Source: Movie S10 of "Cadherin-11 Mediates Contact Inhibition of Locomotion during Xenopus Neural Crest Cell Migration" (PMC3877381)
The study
The authors ask what the cell adhesion molecule cadherin-11 and Wnt/PCP signalling do in contact inhibition of locomotion, the response of migrating cranial neural crest cells when they touch each other. They use Xenopus laevis embryos, explants and single cells.

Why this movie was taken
It is one of a set of explant confrontation assays, in which two cultured cranial neural crest explants are placed next to each other and filmed. Green is a wildtype explant with the membrane marker GAP43-GFP. Red is an explant with the membrane marker GAP43-mcherry, coinjected with Dsh(DEP+), a Dishevelled construct used to block Wnt/PCP without interfering with canonical Wnt signalling. Yellow is where red and green overlap in the image. Single panel, spinning disc confocal, 10x objective. Images are stated as captured every 3 min; the movie has 62 frames and its printed clock runs from 0 to about 11 h 53 min, so frames shown are about 12 min apart on average. Scale bar 50 µm.

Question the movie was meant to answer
How do the two explants and their cells behave towards each other over time when Wnt/PCP signalling is blocked in one of them?

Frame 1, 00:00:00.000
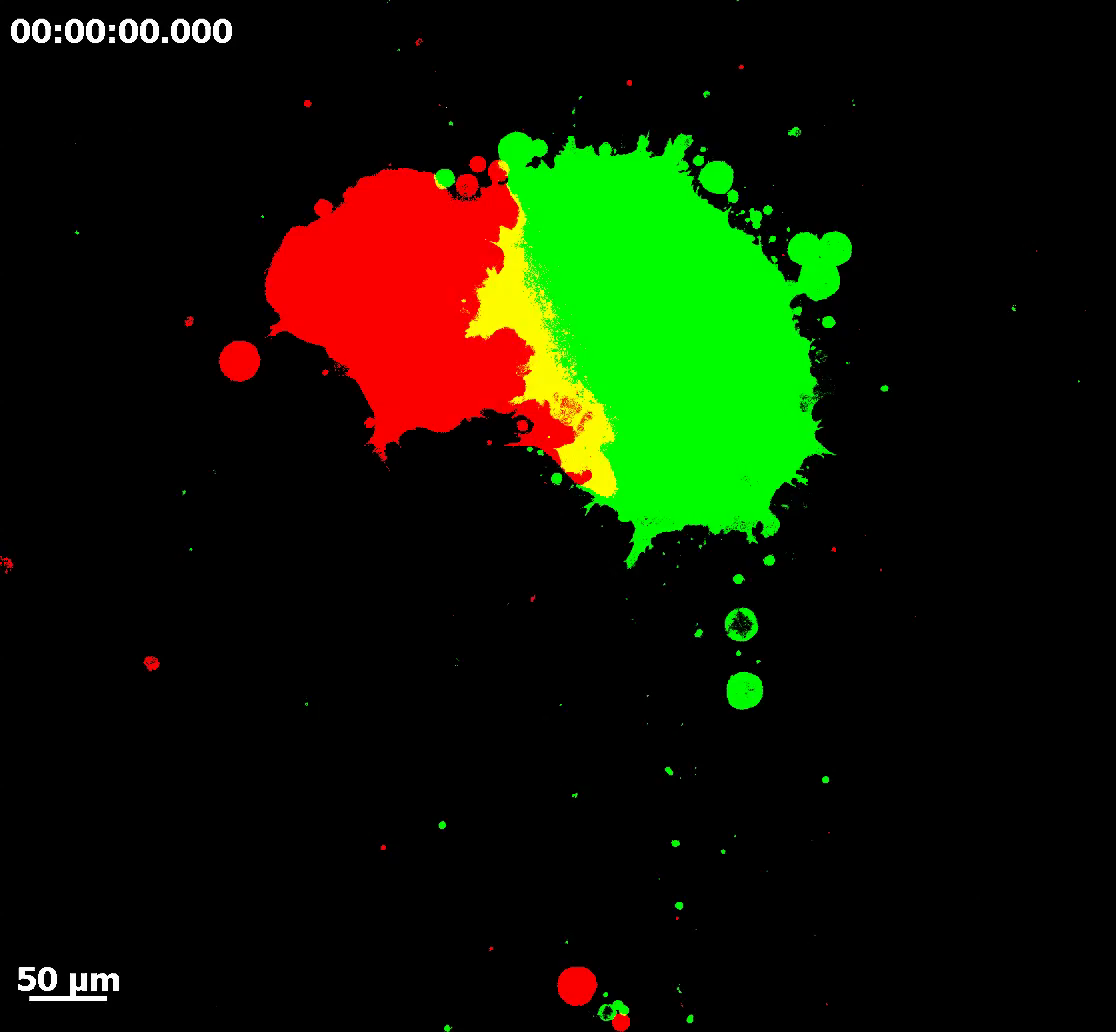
Two clusters of Xenopus cranial neural crest have already met, and their cells are pressed together along a continuous front. Neural crest cells spread and crawl on matrix using lamellipodia and filopodia. From other work, when two of them touch, each normally collapses its protrusions at the contact, repolarises and moves away: contact inhibition of locomotion. This response needs cadherin-based contact and Wnt/PCP signalling, which activates RhoA-ROCK (PMC4552721). Between whole explants it shows as a failure to invade, so that confronted clusters overlap very little (PMC4552721, PMC8431534). Here the GAP43-GFP explant is wildtype, while Dsh(DEP+) should block PCP in the GAP43-mCherry explant, so the test is whether one impaired partner lets cells of either side invade.

The wildtype cluster is larger and bristles with short protrusions around its free edge, so its outer cells are adhering and exploring. The Dsh(DEP+) cluster has a smoother outline with only a few pointed protrusions, perhaps because it has spread less. Along the contact, the two markers share an uneven band averaging about 25 µm wide, roughly one or two cells, and covering a fifth of the Dsh(DEP+) footprint. The wildtype pair filmed in the same series starts with under 5% shared, so mixing may have begun here before filming. Cells could also simply lie over one another; the saturated signal cannot separate these. Round, isolated cells nearby have not spread and are probably loose or dying.

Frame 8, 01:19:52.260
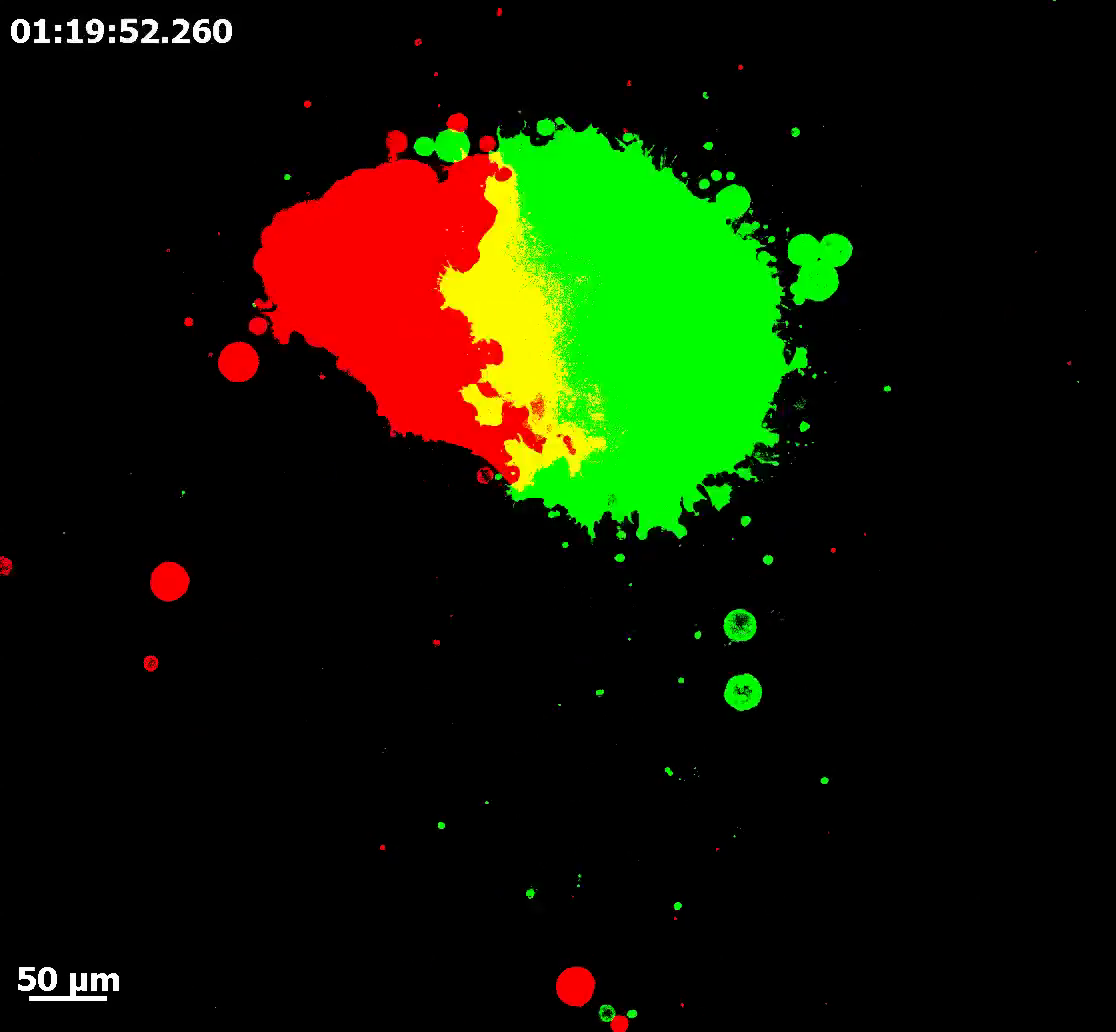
The two explants are staying attached while wildtype cells advance into the Dsh(DEP+) cluster, so the shared zone grows from about 5,200 to 9,000 µm², or from a fifth to almost a third of the Dsh(DEP+) footprint. Attachment alone says little, because the wildtype pair filmed in the same series also stays joined; the widening overlap is the informative sign. The wildtype cluster's far free edge has moved about 20 µm toward its partner while loose cells nearby stayed put, so this is tissue movement, not stage drift. The notch below the junction has filled in and the pair has a rounder outline, yet its total footprint is unchanged. The Dsh(DEP+) cells have not been pulled in: their footprint grew by about 13%, although the pointed protrusions beside the notch are gone.

At the contact, GFP-labelled fronts reach about 15–30 µm farther into Dsh(DEP+) territory over most of its length, with irregular fingers around mCherry-only patches. Near the notch, mCherry signal has withdrawn from the wildtype cluster, so mixing is lopsided. Wildtype cells are probably crawling among or over partners that fail to repel them, though the whole wildtype cluster pushing toward its partner could also widen the overlap.

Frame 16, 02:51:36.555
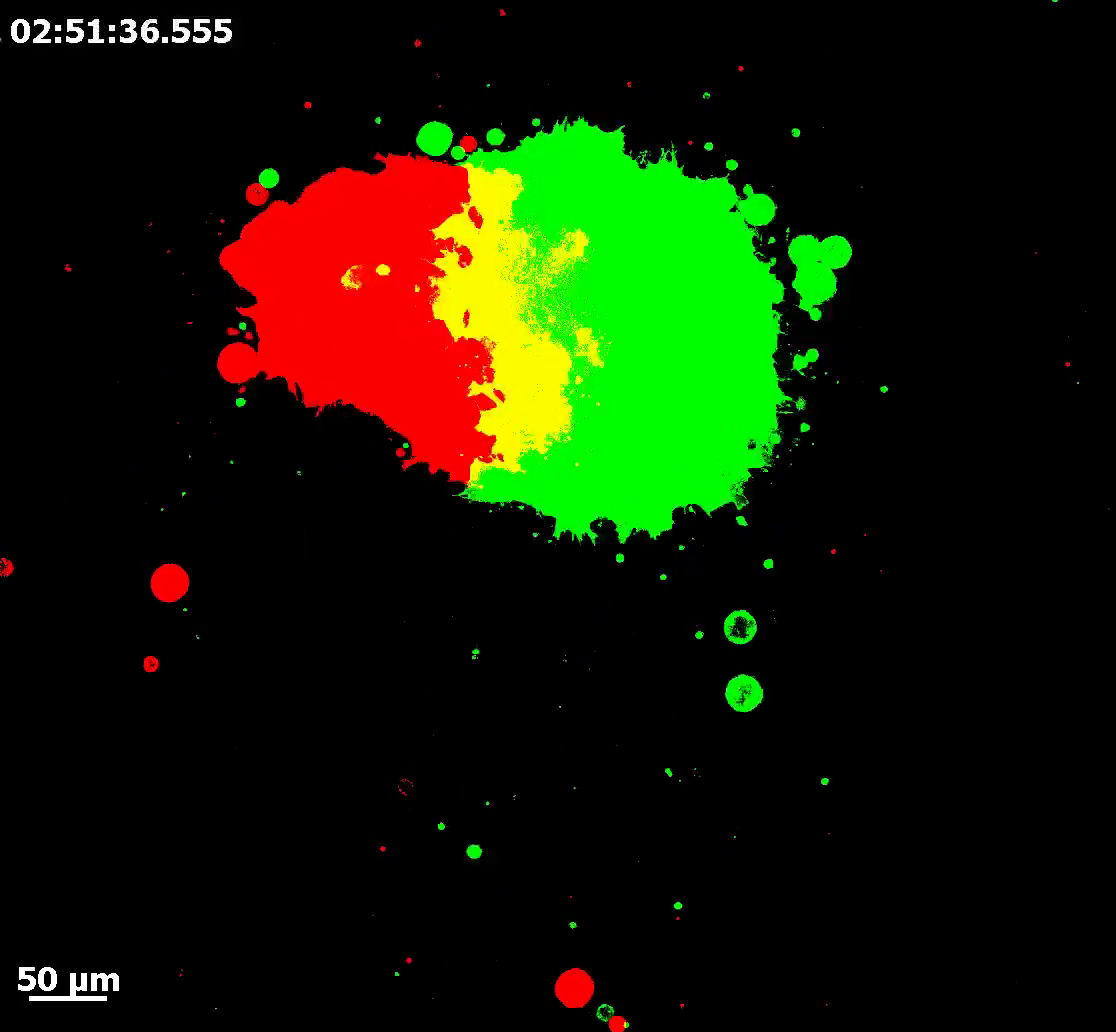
The wildtype cells are pushing further into the Dsh(DEP+) cluster toward both ends of the contact. Their front has shifted about 20-30 µm toward the partner there, but their far edge has barely moved, so this looks like advance rather than drift. At mid-contact a GFP finger extended and then broke up. Small GFP patches next appeared deeper, now roughly 35-50 µm ahead of the front. At only about 7–15 µm across they are too small to be whole spread cells, so they are more likely pieces left by the broken finger than an advance party. A few mCherry spots also appear inside the wildtype cluster, so mixing is no longer strictly one-way, though still limited.

The Dsh(DEP+) cells are also still spreading: their footprint has grown by a further 13%, their free edge has grown fine protrusions and its tip has advanced about 20 µm. The block therefore spares protrusion into open space. Together this fits weakened repulsion at the contact, but push from the wildtype side could contribute.

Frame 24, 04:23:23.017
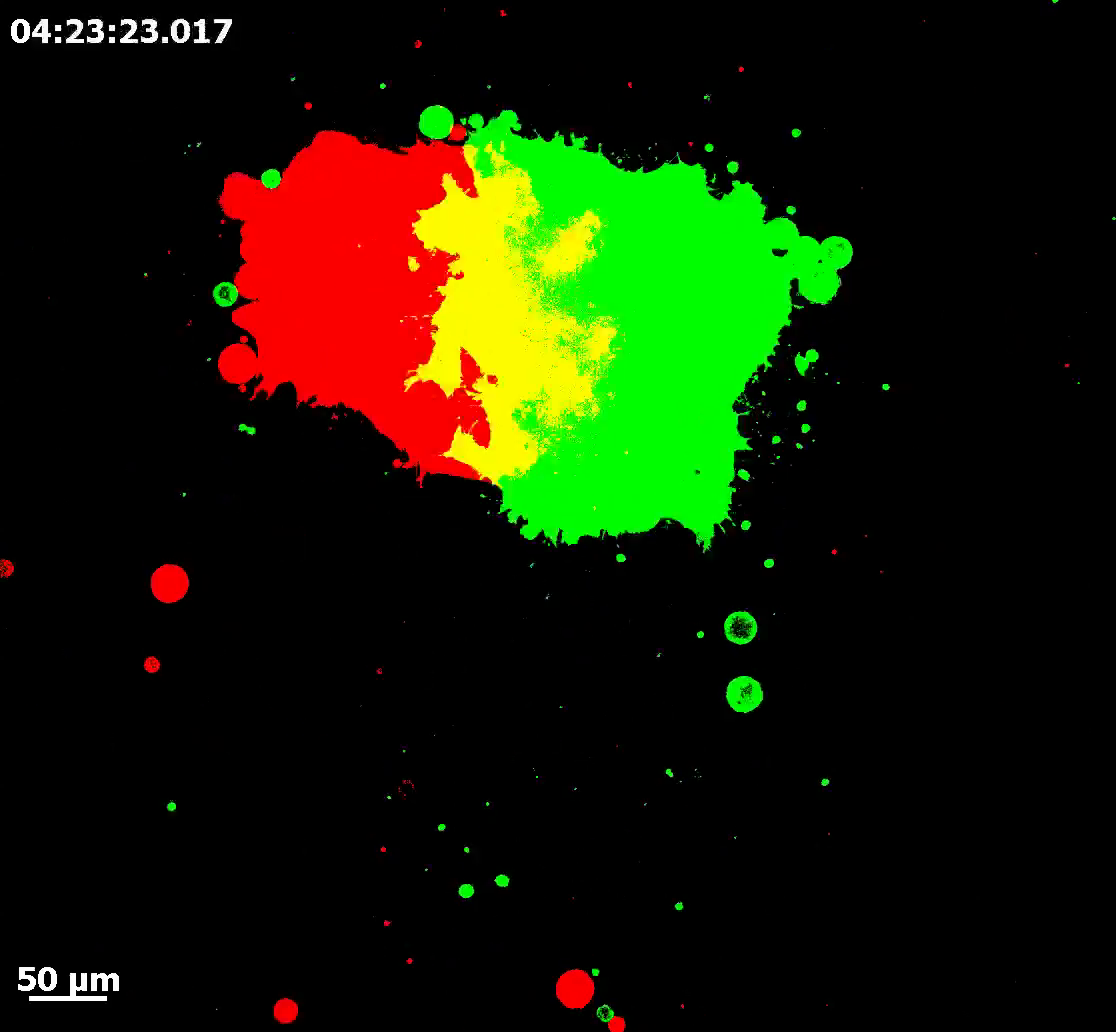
The two explants remain joined, and their cells now overlap in both directions. The shared zone has widened from roughly 65-80 µm to about 85–115 µm in the middle and takes in nearly 40% of the Dsh(DEP+) footprint. In the wildtype pair filmed in the same series, the overlap at this age is only about 10% of the smaller explant, as expected if repulsion holds there and fails here. The wildtype front stayed fairly even until about 3 h 50 min, then pushed out irregular lobes that reached about 35–40 µm farther toward the notch end. On the other side, mCherry signal has gained about 10–15 µm into the wildtype cluster in the upper part of the contact and up to 40 µm in the middle, where it has also filled in. Cells from both sides probably slide between or over each other, although the projected signal cannot show which.

The deeper GFP patches rounded into specks and faded before the front reached them, which supports their being fragments.

The wildtype's far lower flank retracted about 25 µm, leaving GFP-labelled specks behind, while the Dsh(DEP+) cluster's upper free edge spread by a similar distance. Wildtype cells may therefore be shifting toward the contact, or simply losing adhesion locally.

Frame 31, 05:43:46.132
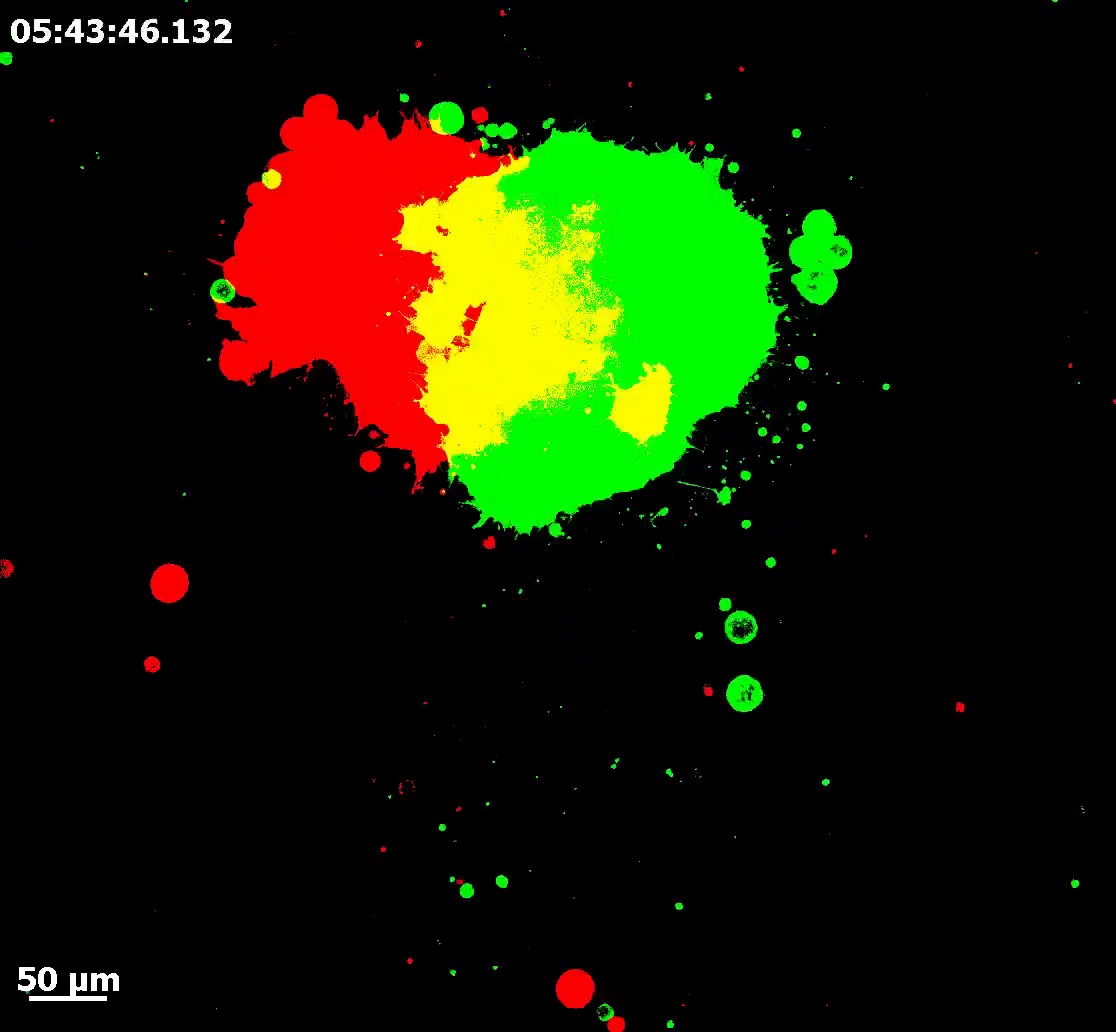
A compact group of Dsh(DEP+) membrane, about 35 by 50 µm and so probably one cell or a small group, has broken from the contact zone into wildtype territory. It bulged from the deepest mCherry edge after about 5 h, rounded into a knob and separated, its far edge gaining roughly 25-30 µm in 45 min, a plausible crawling speed. A coherent body is stronger evidence of mixing than the earlier specks, though it may lie over or under its neighbours.

The wildtype front made little net gain at mid-contact, where a finger reached out and withdrew, but GFP filled most of the mCherry-only pockets behind it. The wildtype cluster is also drawing in: its far lower flank retracted by about 40–50 µm, leaving thin fibres and specks, its lower lobe slid toward the partner, and its footprint fell by nearly a tenth. mCherry cells meanwhile extended along the opposite free edge. These opposite edge movements could look like the joined explants turning, but the line between their centres swung by only about 3°, too little to have carried the breakaway group on its own. Loss of adhesion along the flank, or traction of wildtype cells toward the contact, explains the retraction better.

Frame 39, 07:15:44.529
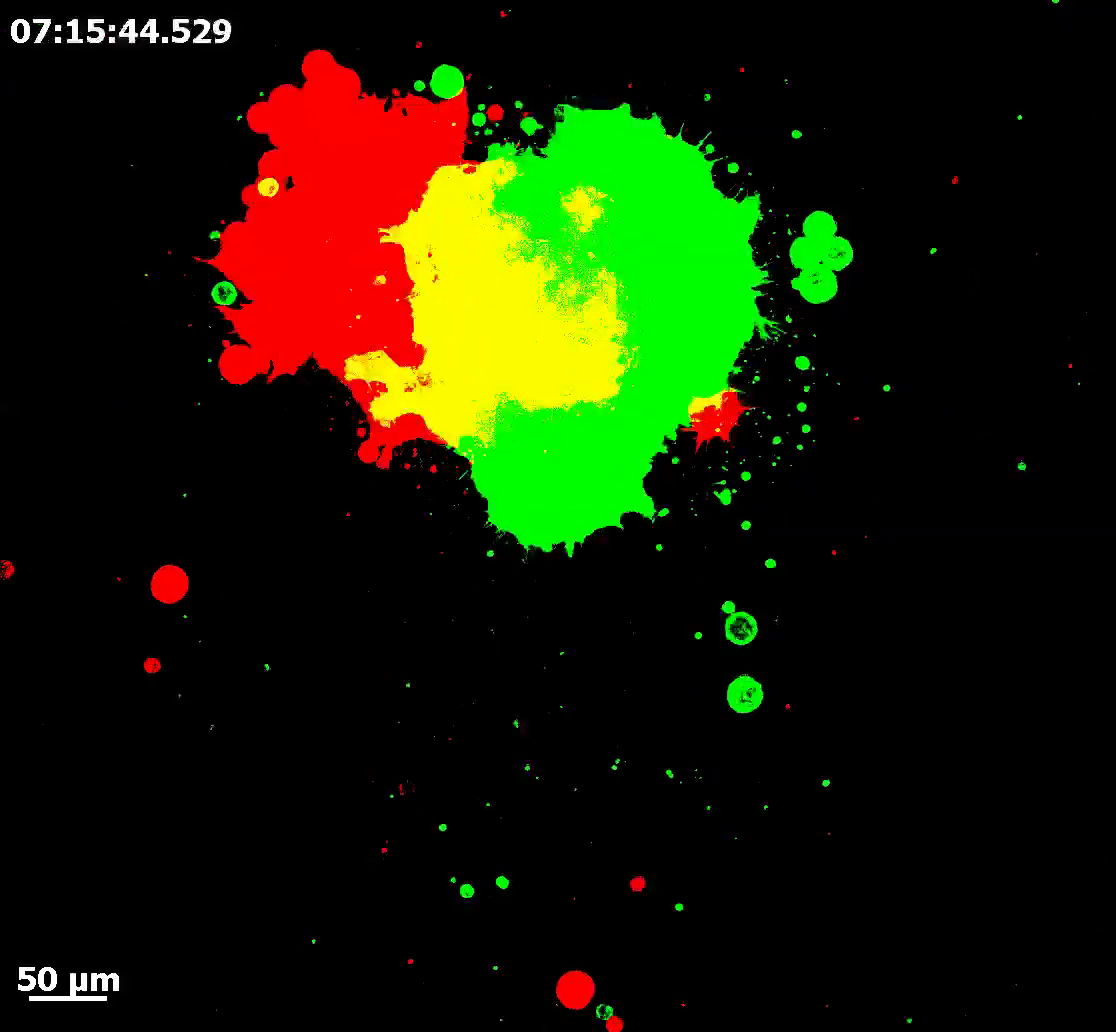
The Dsh(DEP+) breakaway group has crossed the remaining wildtype territory and come out at its far free edge, the strongest sign yet that contact is not turning these cells back. It rounded up, then stretched toward the edge after about 6 h, its rear briefly touching the main mCherry edge again. It showed an mCherry-only tip by 6 h 30 min and now sits mostly outside with spiky protrusions, about 45 µm farther on after 90 min. Stretching and protruding suggest active crawling, although the wildtype edge also retracted there and helped expose it. It could have passed over or under its neighbours.

The bulk of the two explants mixes little further: the shared zone still covers about 45% of the Dsh(DEP+) footprint, as it did 90 min ago. Wildtype membrane filled most remaining mCherry-only pockets, and near the notch its front advanced up to about 50 µm, mostly after 6 h 40 min, but elsewhere the front barely moved. At the opposite end, a thin mCherry bridge withdrew between 6 h 40 min and 7 h, opening a cleft while the Dsh(DEP+) edge spread outward. This could be local repulsion or just tension from spreading; the broad overlap below still holds the explants together.

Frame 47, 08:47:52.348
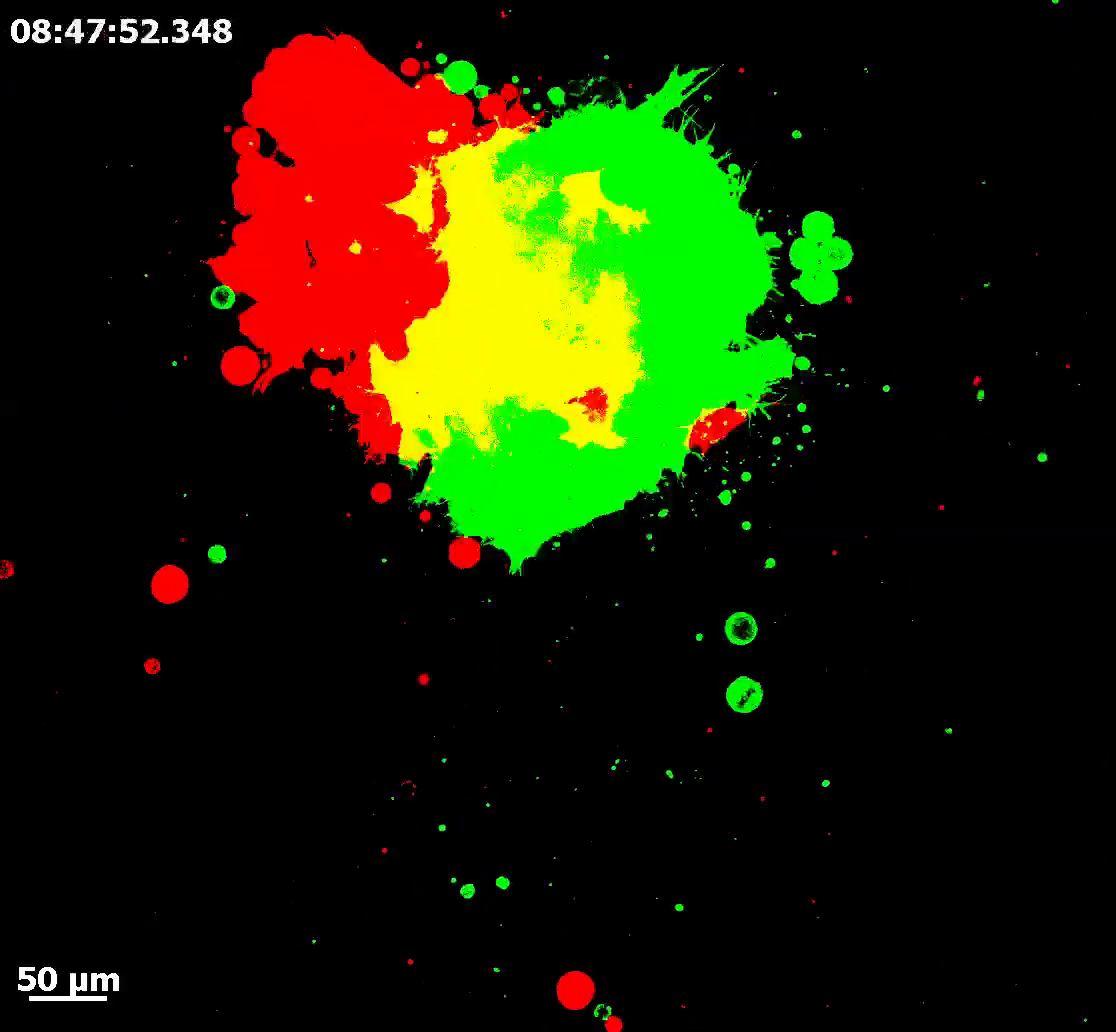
The joined mass now spreads outward without coming apart, its footprint growing by about 13%, and the shared zone grows only in step with it, still about 45% of either explant's smaller share. The cleft seen in the last note refilled with mCherry-labelled cells by about 8 h, so it was not stable repulsion. The breakaway Dsh(DEP+) group stretched into a spindle about 65 µm long by 8 h 25 min, its tip reaching some 35 µm farther into open space, then pulled back and shortened by the end. It is motile and protrusive but probably still adheres to the wildtype edge.

Inside the wildtype explant, the upper mCherry island changed from rounded to elongated, then extended points after 8 h 13 min, suggesting active cells. An mCherry-only pocket also opened deep in the overlap, where wildtype membrane may have parted or slid away.

In the other direction, a pointed GFP patch about 30 µm long, possibly one cell, nearly separated into Dsh(DEP+) territory as the main wildtype front beside it withdrew roughly 15–25 µm. At the notch end, the wildtype tongue reached about 20 µm farther along the Dsh(DEP+) edge by 7 h 50 min, then drew back. Meanwhile, wildtype free edges extended large protrusions. These withdrawals could be partial repulsion, or traction from outward spreading.

